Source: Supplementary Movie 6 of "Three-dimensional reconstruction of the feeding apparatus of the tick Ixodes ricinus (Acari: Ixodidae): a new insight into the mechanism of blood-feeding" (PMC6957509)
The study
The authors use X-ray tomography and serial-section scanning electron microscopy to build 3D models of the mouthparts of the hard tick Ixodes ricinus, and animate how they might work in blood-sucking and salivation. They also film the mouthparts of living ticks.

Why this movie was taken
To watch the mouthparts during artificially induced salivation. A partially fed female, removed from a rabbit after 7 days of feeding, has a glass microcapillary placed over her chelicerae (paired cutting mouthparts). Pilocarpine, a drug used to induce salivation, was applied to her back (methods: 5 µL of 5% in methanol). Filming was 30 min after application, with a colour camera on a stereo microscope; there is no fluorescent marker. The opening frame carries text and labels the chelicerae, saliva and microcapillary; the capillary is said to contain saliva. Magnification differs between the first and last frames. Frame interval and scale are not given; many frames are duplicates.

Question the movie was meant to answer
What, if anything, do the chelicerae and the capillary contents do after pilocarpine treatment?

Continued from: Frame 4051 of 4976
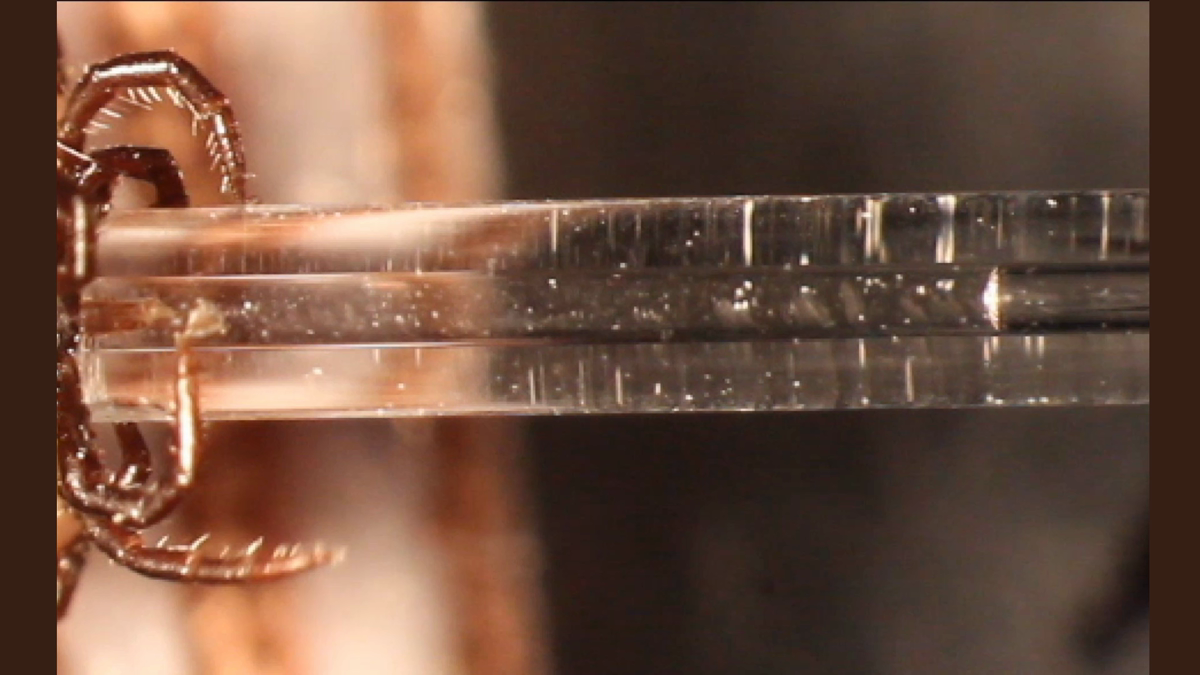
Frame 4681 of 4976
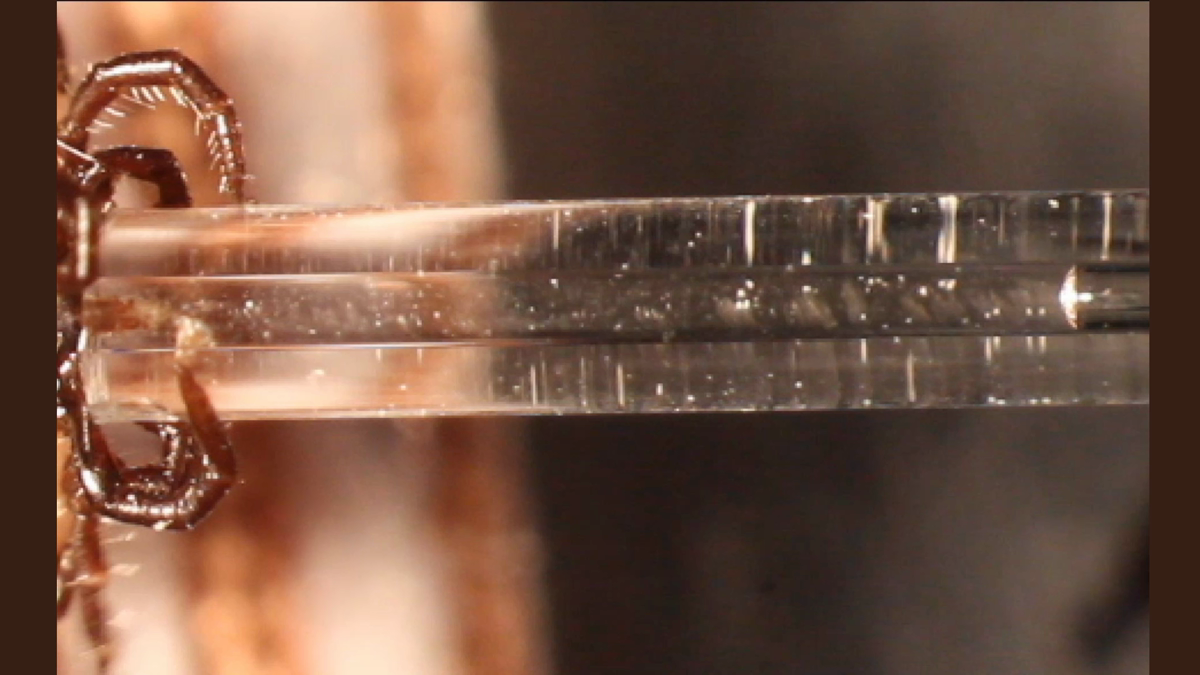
The glands keep secreting for most of this interval, then the tick appears to take fluid back a second time. Against fixed marks on the glass, the saliva front gains about one bore width over the first four-fifths, easing toward the end. It then falls back by nearly 0.2 bore width while its meniscus becomes more deeply concave, rebounds sharply and ends about where the reversal began. As the front recedes, a glint at the tube mouth, probably the fluid's rear surface, appears inside the tube and then moves back out. Both ends drawing inward, as in the first reversal, suggest fluid leaving through the mouthparts, most likely by pharyngeal suction. No tool is near this time, so the reversal does not need handling. Drinking against continuing secretion could also explain why the gain slowed beforehand.

The chelicerae keep making short pushes and withdrawals throughout, partly hidden behind the pad, and they uncover the probable hypostome between pushes. These continue at much the same intensity through advance and reversal, so cheliceral movement does not by itself set the direction of flow.

A free leg beats fast enough to blur, swings back, returns beneath the tube and withdraws again. The planted leg bends more and its pad slips slightly across the glass before the reversal, so limb activity and fluid movement again look loosely linked at most.

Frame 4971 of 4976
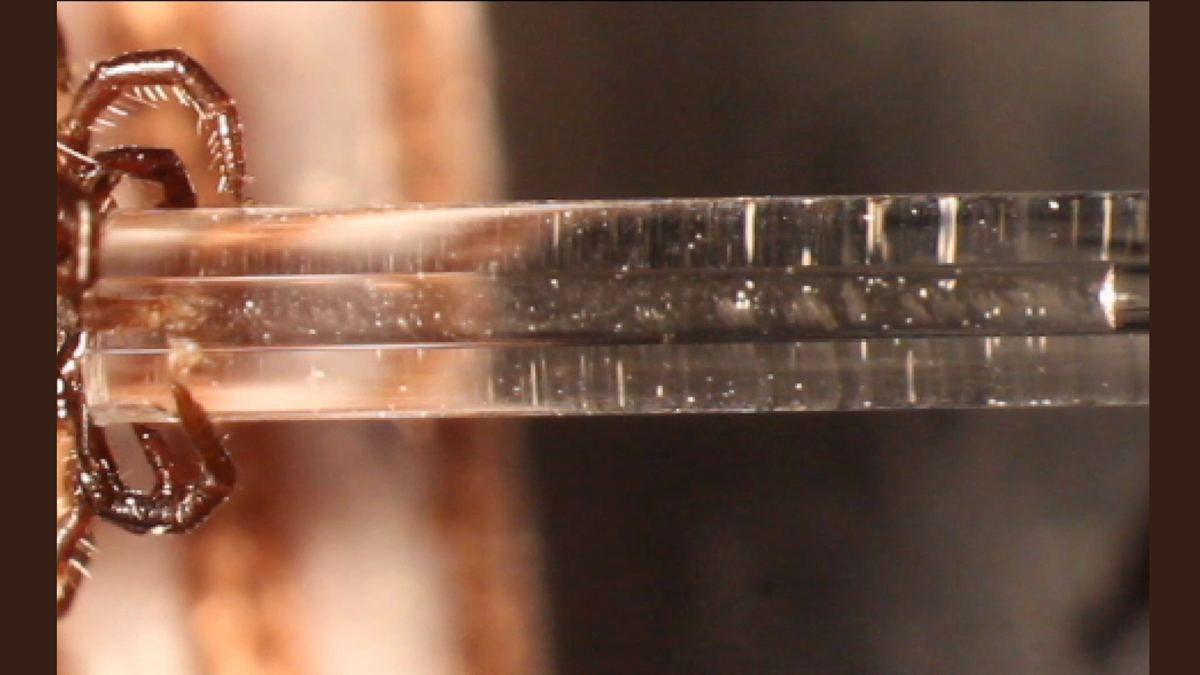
The glands resume net delivery after the second fall-back, so that reversal was not exhaustion. Against fixed marks on the glass, the saliva front moves slowly at first, then gains about half a bore width in fairly even steps, slowing again at the last. Once moving, it roughly matches the earlier steady rate, which fits continuing gland drive with brief pauses or suction.

The chelicerae keep stroking, and are easier to see as the planted pad slips toward the side of the bore. Their tips draw back to a blunter end and rest there, probably uncovering the hypostome, then push out by perhaps a third to half a bore width, ease back, and extend again. Part of the apparent re-extension is unmasking by the pad, but the first withdrawal opens a clear gap. Saliva advances at a similar rate through that rest and through extension.

A free leg keeps sweeping, curling beneath the tube and withdrawing. Overall, the pilocarpine-treated tick both secretes and strokes her chelicerae, but the two are not locked together at this time resolution. Without an untreated tick, this movie cannot assign the strokes to the drug.

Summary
Pilocarpine probably excites nerves that drive the salivary acini: in this species it activates a muscarinic receptor of a type found on axons running to the glands (PMC13022164). Saliva should then pass through the ducts and salivarium and out along the mouthparts. Separately, haemolymph pressure probably extends each chelicera and its own muscles retract it. These internal steps are not visible here.

The saliva column already fills part of the tube at frame 1 and lengthens overall. Measured from tube mouth to front, it grows from about 5.5 bore widths at frame 1241 to roughly 14 at frame 4971. Delivery surges and stalls up to frame 781, runs fairly steadily to 1161, then fluctuates, with near-stalls around 1930–2010 and 2503–2557. It reverses twice, by about 0.4 bore width in 3304–3412 and nearly 0.2 in 4582–4636. Each time the front rebounds abruptly, and net delivery then resumes.

The two chelicerae stroke repeatedly through the movie, with brief rests, although a leg or its pad partly hides them after 2770. Either shaft can extend alone, tips sometimes bend as their digits probably swing outward, and withdrawal uncovers a streaked front that is probably the hypostome. Legs sweep and plant adhesive pads on the glass, without consistent timing to outflow. True rates are unknown, because frames are duplicated and the interval is not given.

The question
The movie answers this partly. It clearly shows net saliva accumulation, well beyond what cheliceral protrusion could displace, interrupted by two reversals. It also shows the chelicerae protruding and retracting many times: about nine strokes in frames 151–781, about six in 781–1161, and similar activity at the tips from 3556 to 4971.

The two are not visibly locked together. Strokes continue during a flow stall (568–613) and during both reversals, and saliva runs fast while both chelicerae rest withdrawn (883–919). In places long rests coincide with stalls (1936–1981, 2242–2287), so a loose link is possible. Faster or smaller movements could be missed. With one tick and no untreated control or pre-drug footage, the movie cannot show that pilocarpine caused either activity.

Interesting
First, the column twice shrinks from both ends: as its front falls back, a glint at the tube mouth, probably the rear surface, moves inward, and both return together (3304–3430, 4582–4654). This points to suction through the mouthparts, so a salivating tick may also drink. I am confident of the reversals and moderately sure of the cause; a tool had disturbed the legs before the first but not the second, and wicking onto the body remains possible. Dyed capillary fluid, gut inspection and recordings from pharyngeal muscle would test it.

Second, the chelicerae move independently: one extends while its partner stays back, and either can lead (199–217, 595–613, 1333–1342). Confidence is high; the study's film of an unfed, treated female shows separate shafts over an exposed hypostome too. Whether an alternating pattern generator exists is unclear, because the order is irregular. High-speed imaging with each side's muscles recorded would test it.

Third, outflow stops and restarts, with no sign of final exhaustion. Gland drive, duct release or suction could vary; in related ticks, dopamine separately controls fluid entry into acini and their contraction (PMC4748274). The front may also stick on the glass. I am fairly sure of the pattern and unsure of its origin. Collecting saliva under oil, with the pharynx blocked, would help separate these.

